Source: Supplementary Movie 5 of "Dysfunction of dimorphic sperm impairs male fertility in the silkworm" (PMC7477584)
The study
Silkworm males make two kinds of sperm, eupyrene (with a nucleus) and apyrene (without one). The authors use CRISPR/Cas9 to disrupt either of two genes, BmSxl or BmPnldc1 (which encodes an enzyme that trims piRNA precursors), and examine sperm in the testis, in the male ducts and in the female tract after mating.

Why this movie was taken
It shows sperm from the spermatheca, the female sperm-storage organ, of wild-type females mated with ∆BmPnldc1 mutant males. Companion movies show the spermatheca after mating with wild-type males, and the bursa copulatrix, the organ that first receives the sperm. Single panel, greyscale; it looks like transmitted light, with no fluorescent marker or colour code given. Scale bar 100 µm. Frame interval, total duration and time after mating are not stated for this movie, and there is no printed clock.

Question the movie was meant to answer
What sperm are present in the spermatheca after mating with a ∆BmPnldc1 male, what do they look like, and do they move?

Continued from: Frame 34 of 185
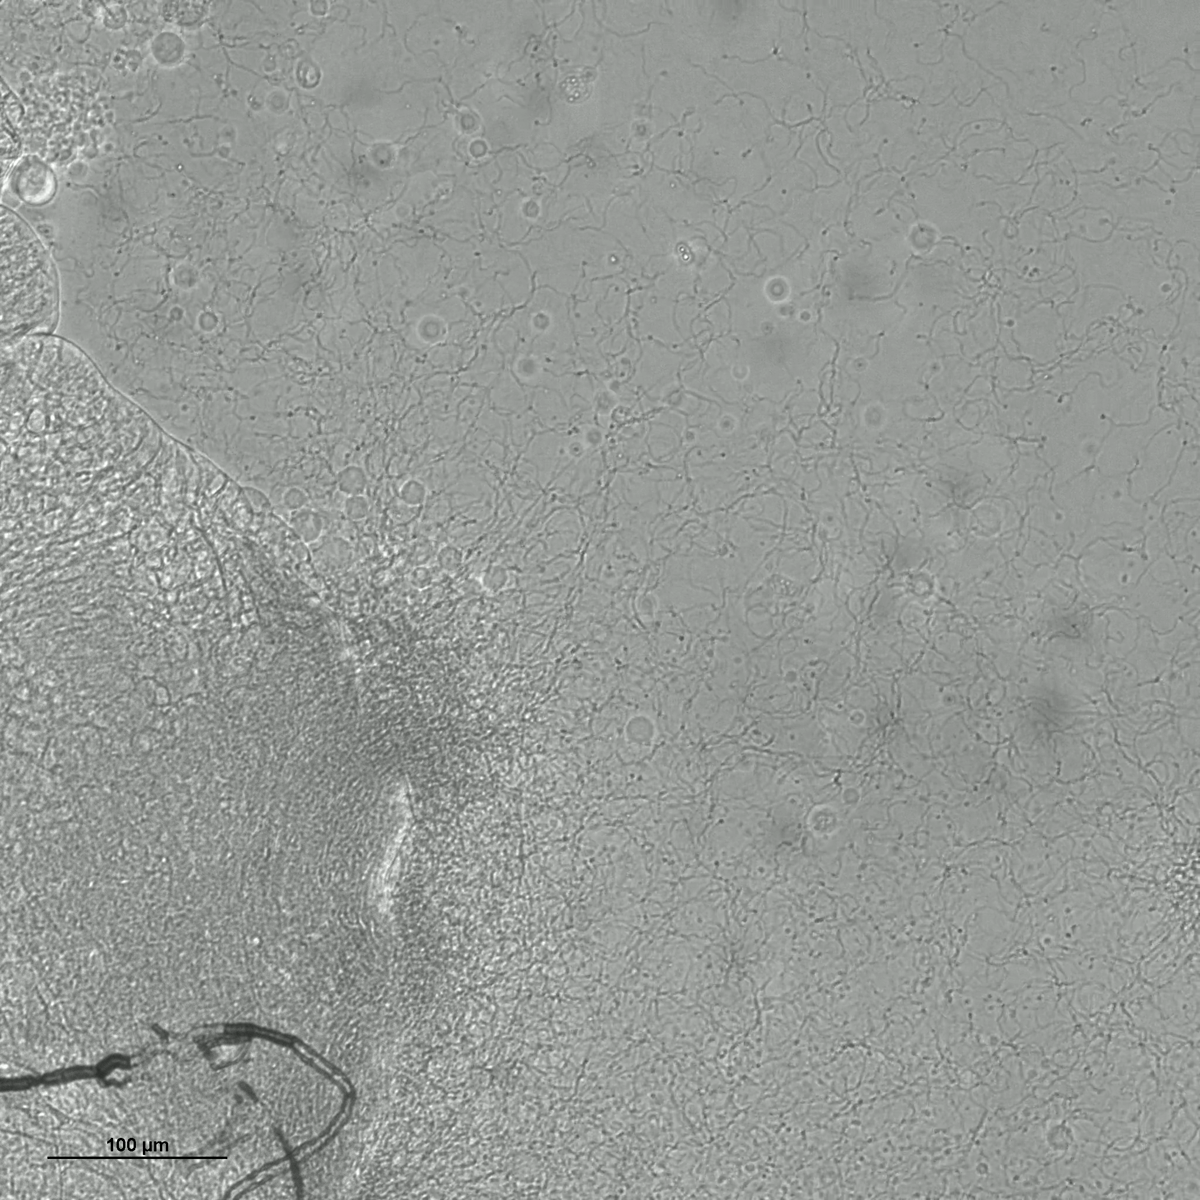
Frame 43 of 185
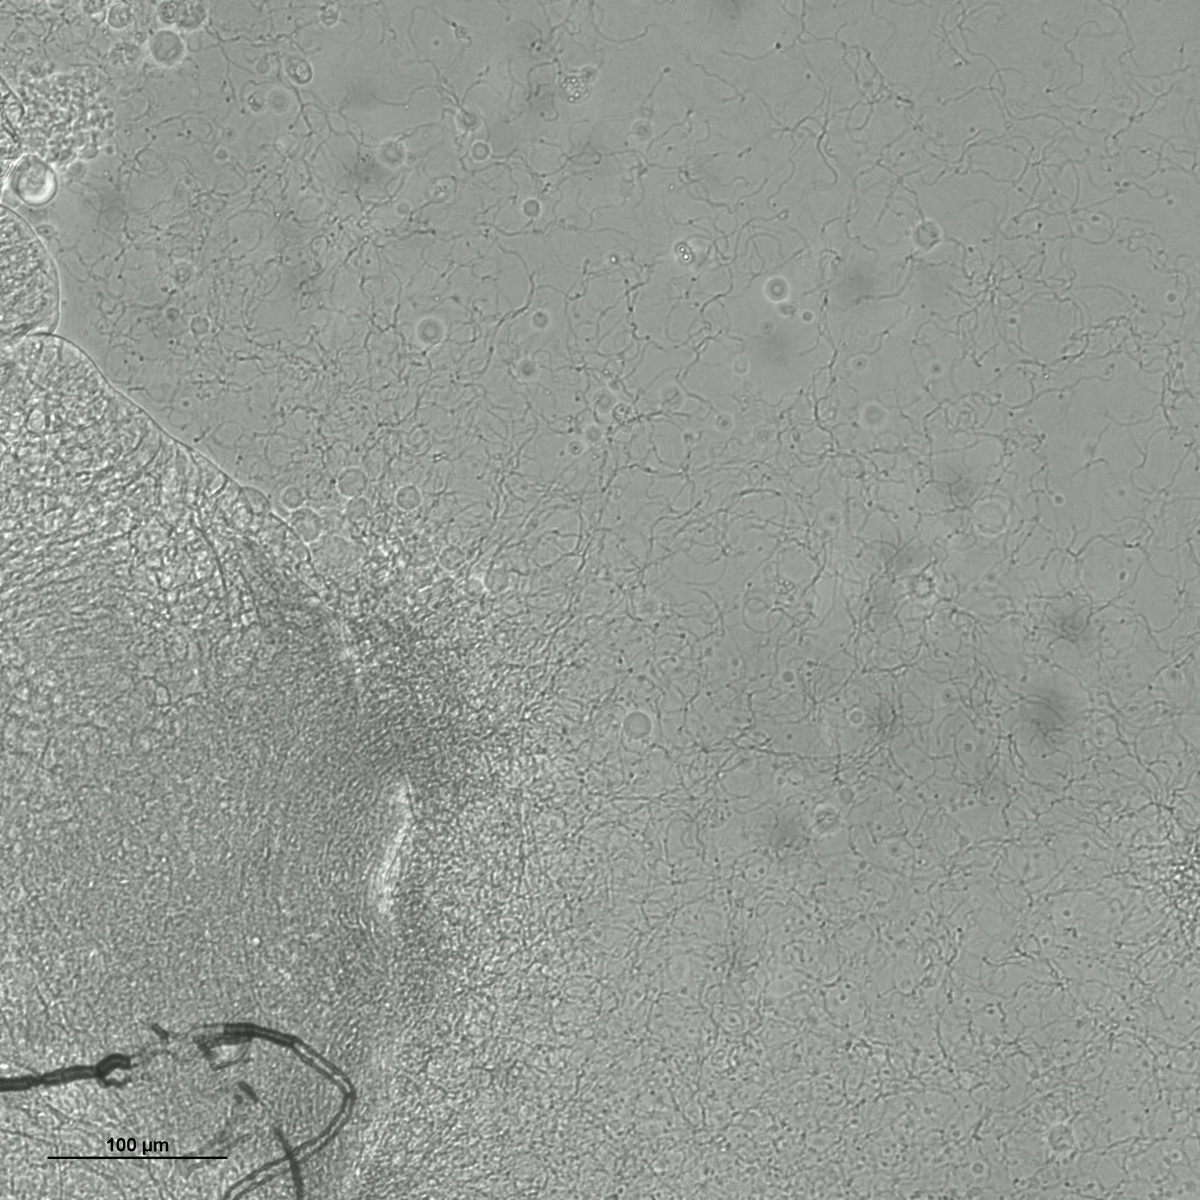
The sperm are bending back and forth rather than steadily unravelling. Beyond the dense mass, flagella beside the grainy round cell open into a rounder ring, draw together into a dark strand, then loosen again, while the cell keeps its place. Farther out, a tight arc gives way to a longer, trailing curve, and a short arc is back near its original place by the end. Individual threads cannot be followed reliably through the crossings, but this return fits flagella held at some points and beating about them. It also strengthens the idea of reversible snagging: the earlier splaying was probably one phase of repeated contact, not the start of dispersal.

Near the organ, two round bodies shift about 5 µm in opposite directions, while another about 50 µm from one of them barely moves, so the stirring remains local. The star-shaped knot, the dense mass and the spermathecal wall hold their places. The sperm therefore remain active without net migration, and their type is still unresolved.

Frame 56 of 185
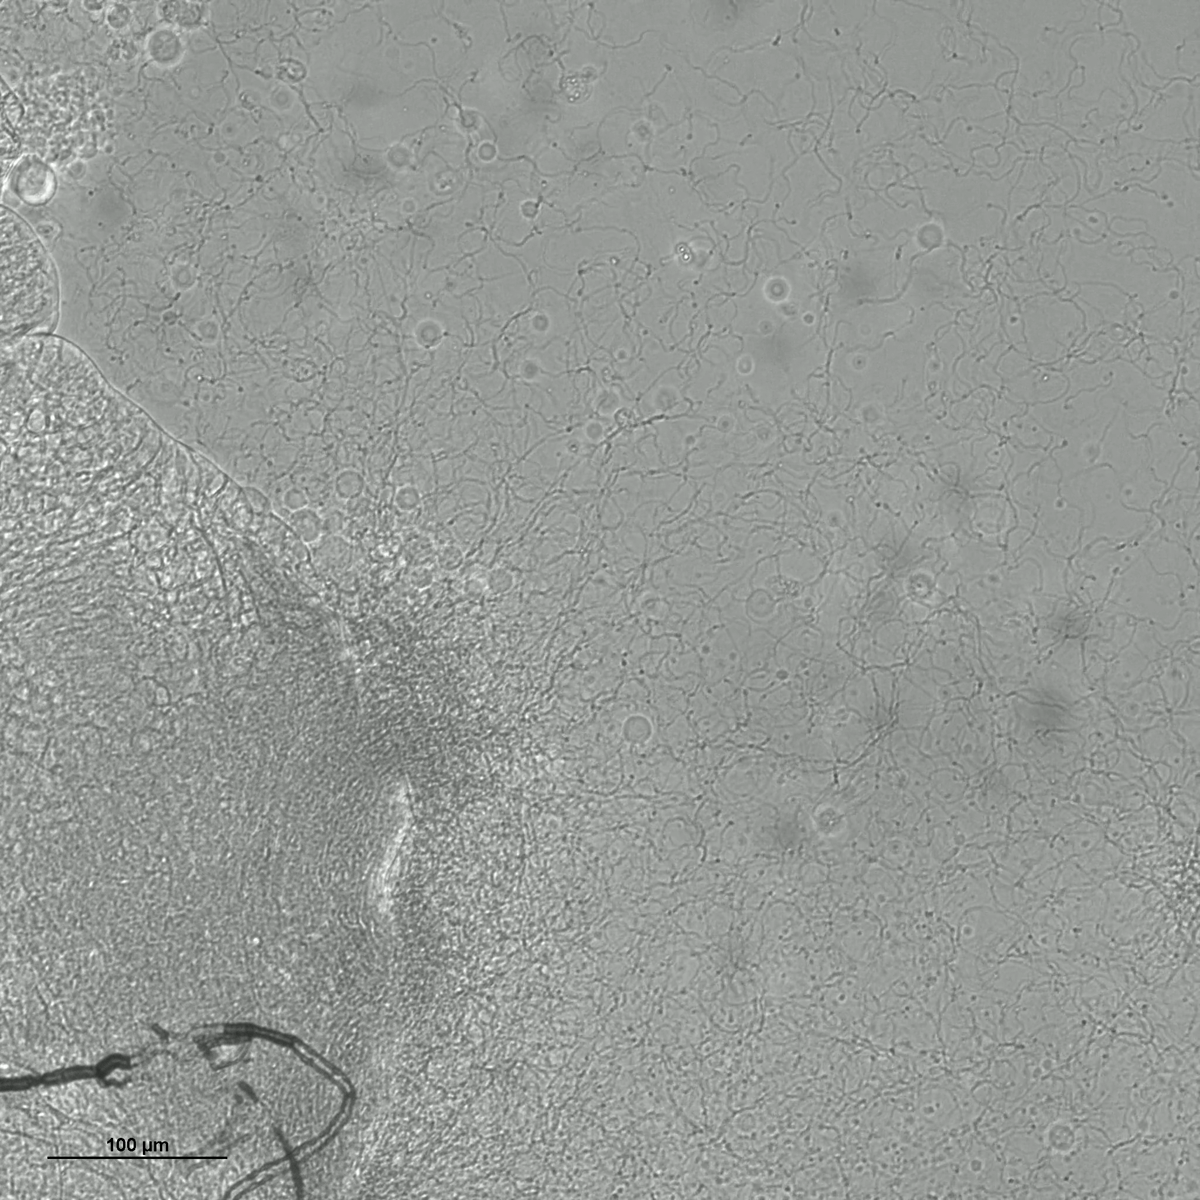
The sperm remain active, and neighbouring flagella now hold together in one place for longer than before. Next to a small round body beyond the dense mass, several flagella form a darker, longer strand by about the middle of the interval and are still together at its end. Flagella lying side by side can be pressed together by their own beating and the fluid it drags, but sticking or snagging would look the same, so this is not evidence of a eupyrene bundle.

Elsewhere the free threads take new curves, and the star-shaped knot far from the organ looks less compact, so even long-lived contacts may loosen; a small focus change could contribute. Round bodies shift at most about 5 µm, in differing directions, and some not at all, which again fits local stirring. The dense mass and spermathecal wall have not moved, so the beating still yields no visible net migration.

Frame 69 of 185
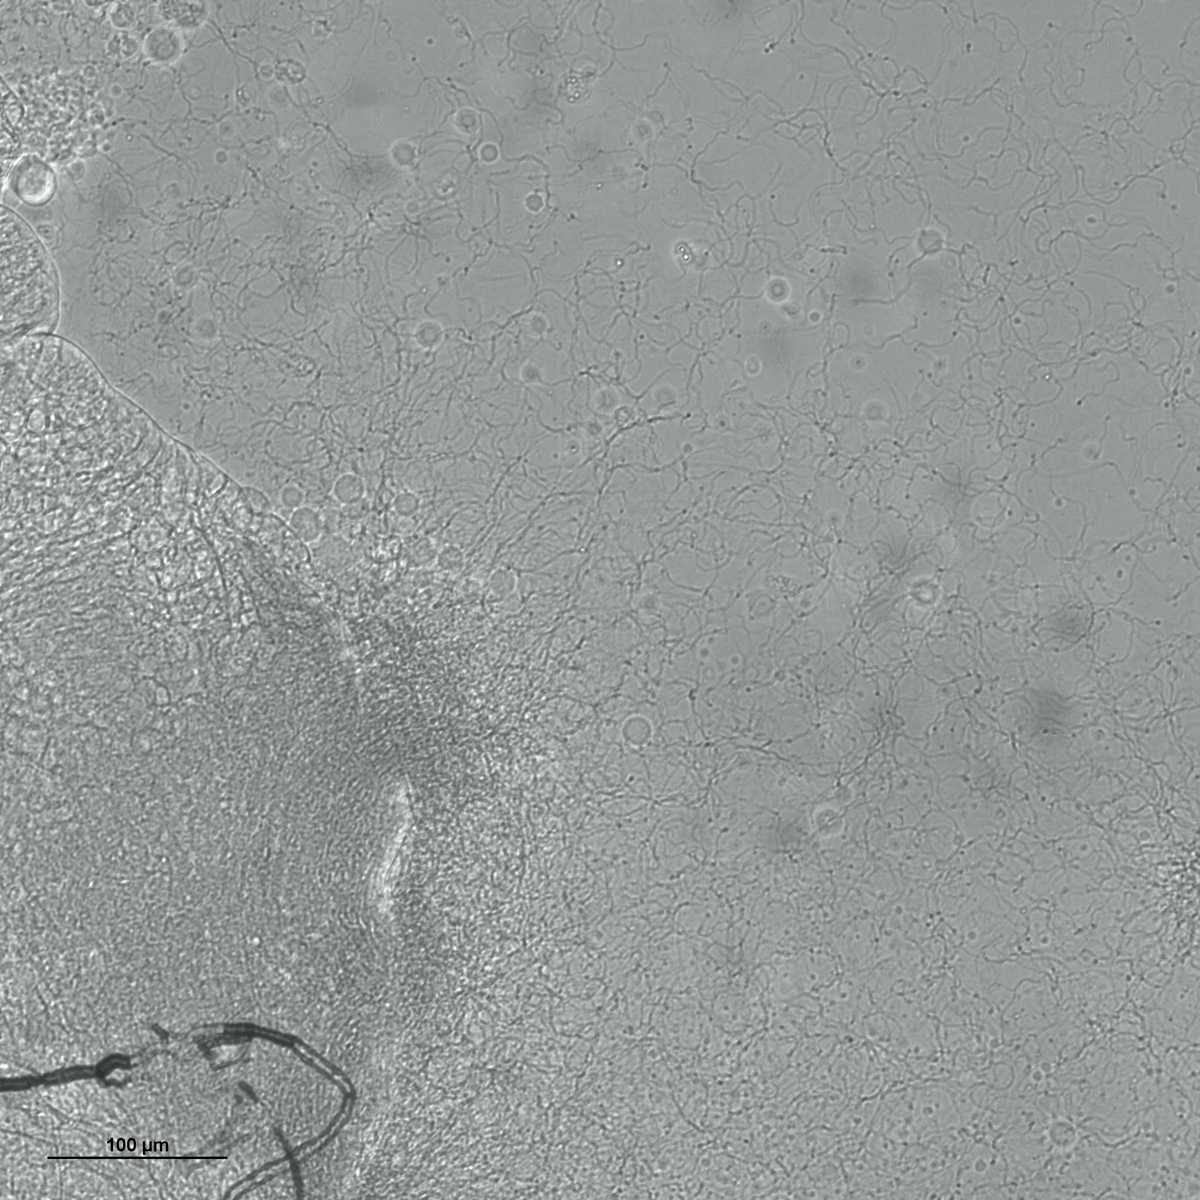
The flagella that had drawn together beside the small round body stay associated, but not rigidly: midway through the interval they make a longer, straighter strand reaching back toward the dense mass, and by the end that strand is bent and partly forked. Its partners probably still slide and bend against one another as their axonemes work, which fits a flexible contact held by snagging or weak sticking better than a fixed bundle.

The star-shaped knot farther out comes further apart: by the end only a loose tangle with a short dark segment and one thread crossing is left where filaments had radiated from a common centre. Sharp threads at the same place have new paths, so this is not just a focus change; contacts that had lasted since the start can evidently be undone.

Round bodies shift by up to about 5 µm, some away from the organ and others toward it, and on average they go nowhere. One body barely moves while its neighbour, less than 20 µm away, shifts about 4 µm, so local stirring or attachment to the glass explains the pattern better than a drift. The dense mass keeps its edge, and sperm type remains undetermined.

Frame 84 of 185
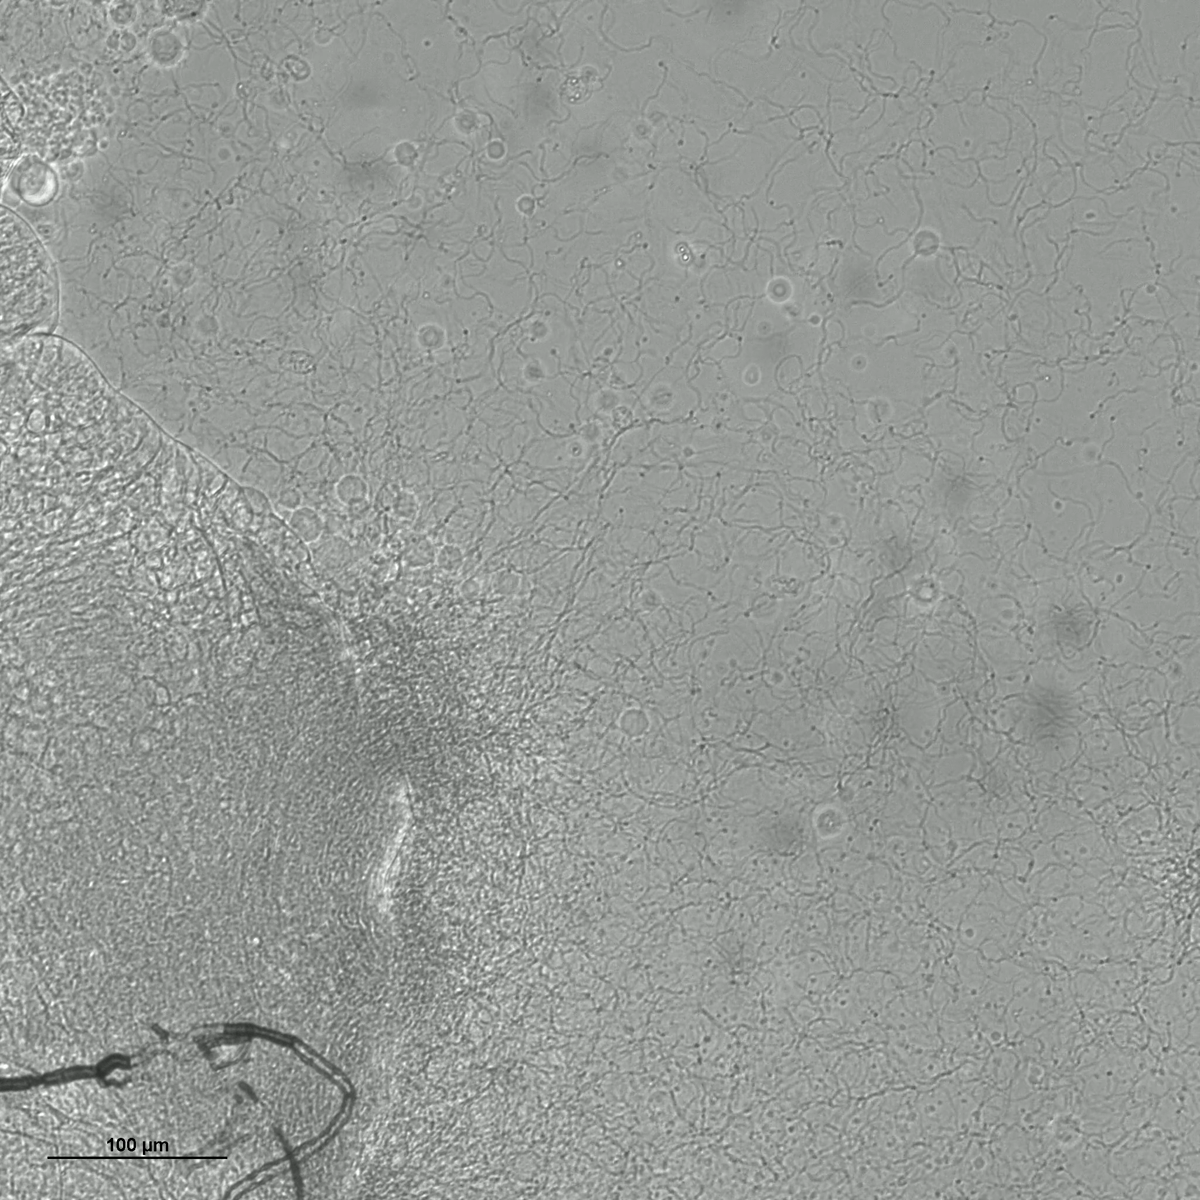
The sperm go on beating within the same tangled network, and the contact beside the small round body persists. Its flagella stay together, though by the end their strand is thinner and more open. This again fits loose snagging or weak sticking, with partners that bend against one another, rather than a tight bundle. Elsewhere free flagella are redrawn: a hooked thread in the open fluid has left its place, and a new loop appears farther out. Where the star-shaped knot had been, only a branched strand of a few flagella remains, so that contact has not re-formed.

Round bodies still move independently, several by about 4-5 µm, some away from the organ and some toward it, while many hardly move. Local stirring, probably by nearby flagella, explains this better than a current.

The dense mass keeps its edge, so the activity still gives no visible migration, and it does not reveal sperm type.

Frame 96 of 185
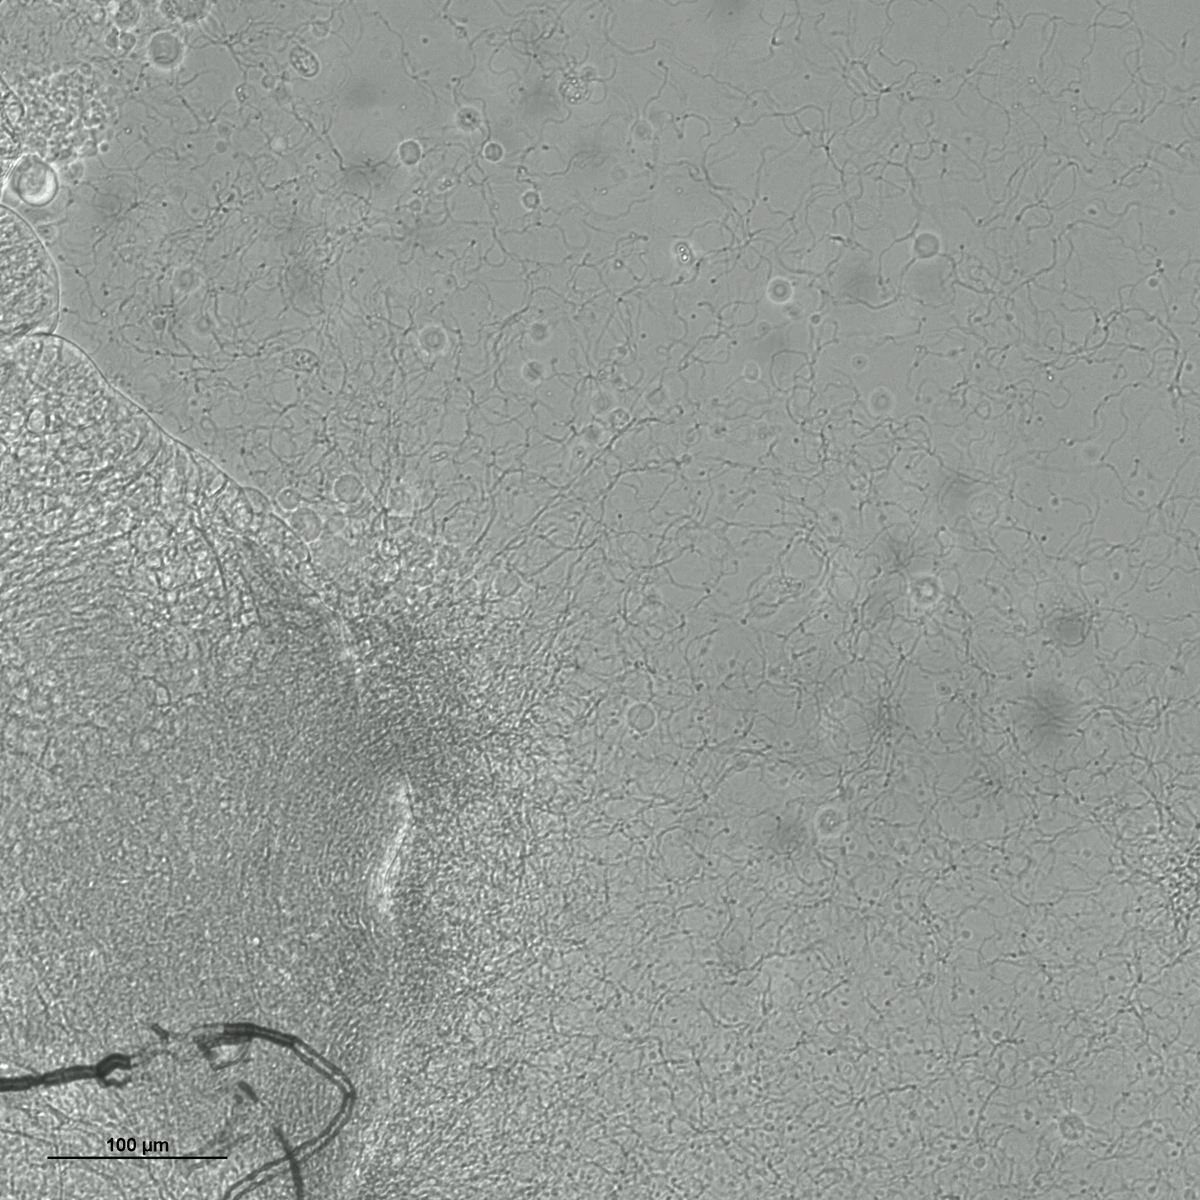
The sperm are still beating in place, and their flagella continue to make and loosen contacts. Just outside the spermathecal wall, several flagella lie roughly parallel in upright strands beside the round bodies. By the end their paths are redrawn and partly hide one of those bodies. The strand at the small round body farther out survives with an altered path, and a curved flagellum in the open fluid now runs up to another round body. Probably any surface or neighbour can catch a flagellum briefly.

One grainy body moves about 7 µm away from the organ, while another shifts about 4 µm toward it and a third hardly moves, so local stirring remains the better reading. Some blurred dark patches sharpen into a ring or a star-like tuft, as a change of focus or depth would cause, showing that cells and tangled flagella occupy several depths. Some apparent loosening of knots in earlier notes may therefore be movement out of focus. The dense mass keeps its edge, and sperm type remains unresolved.

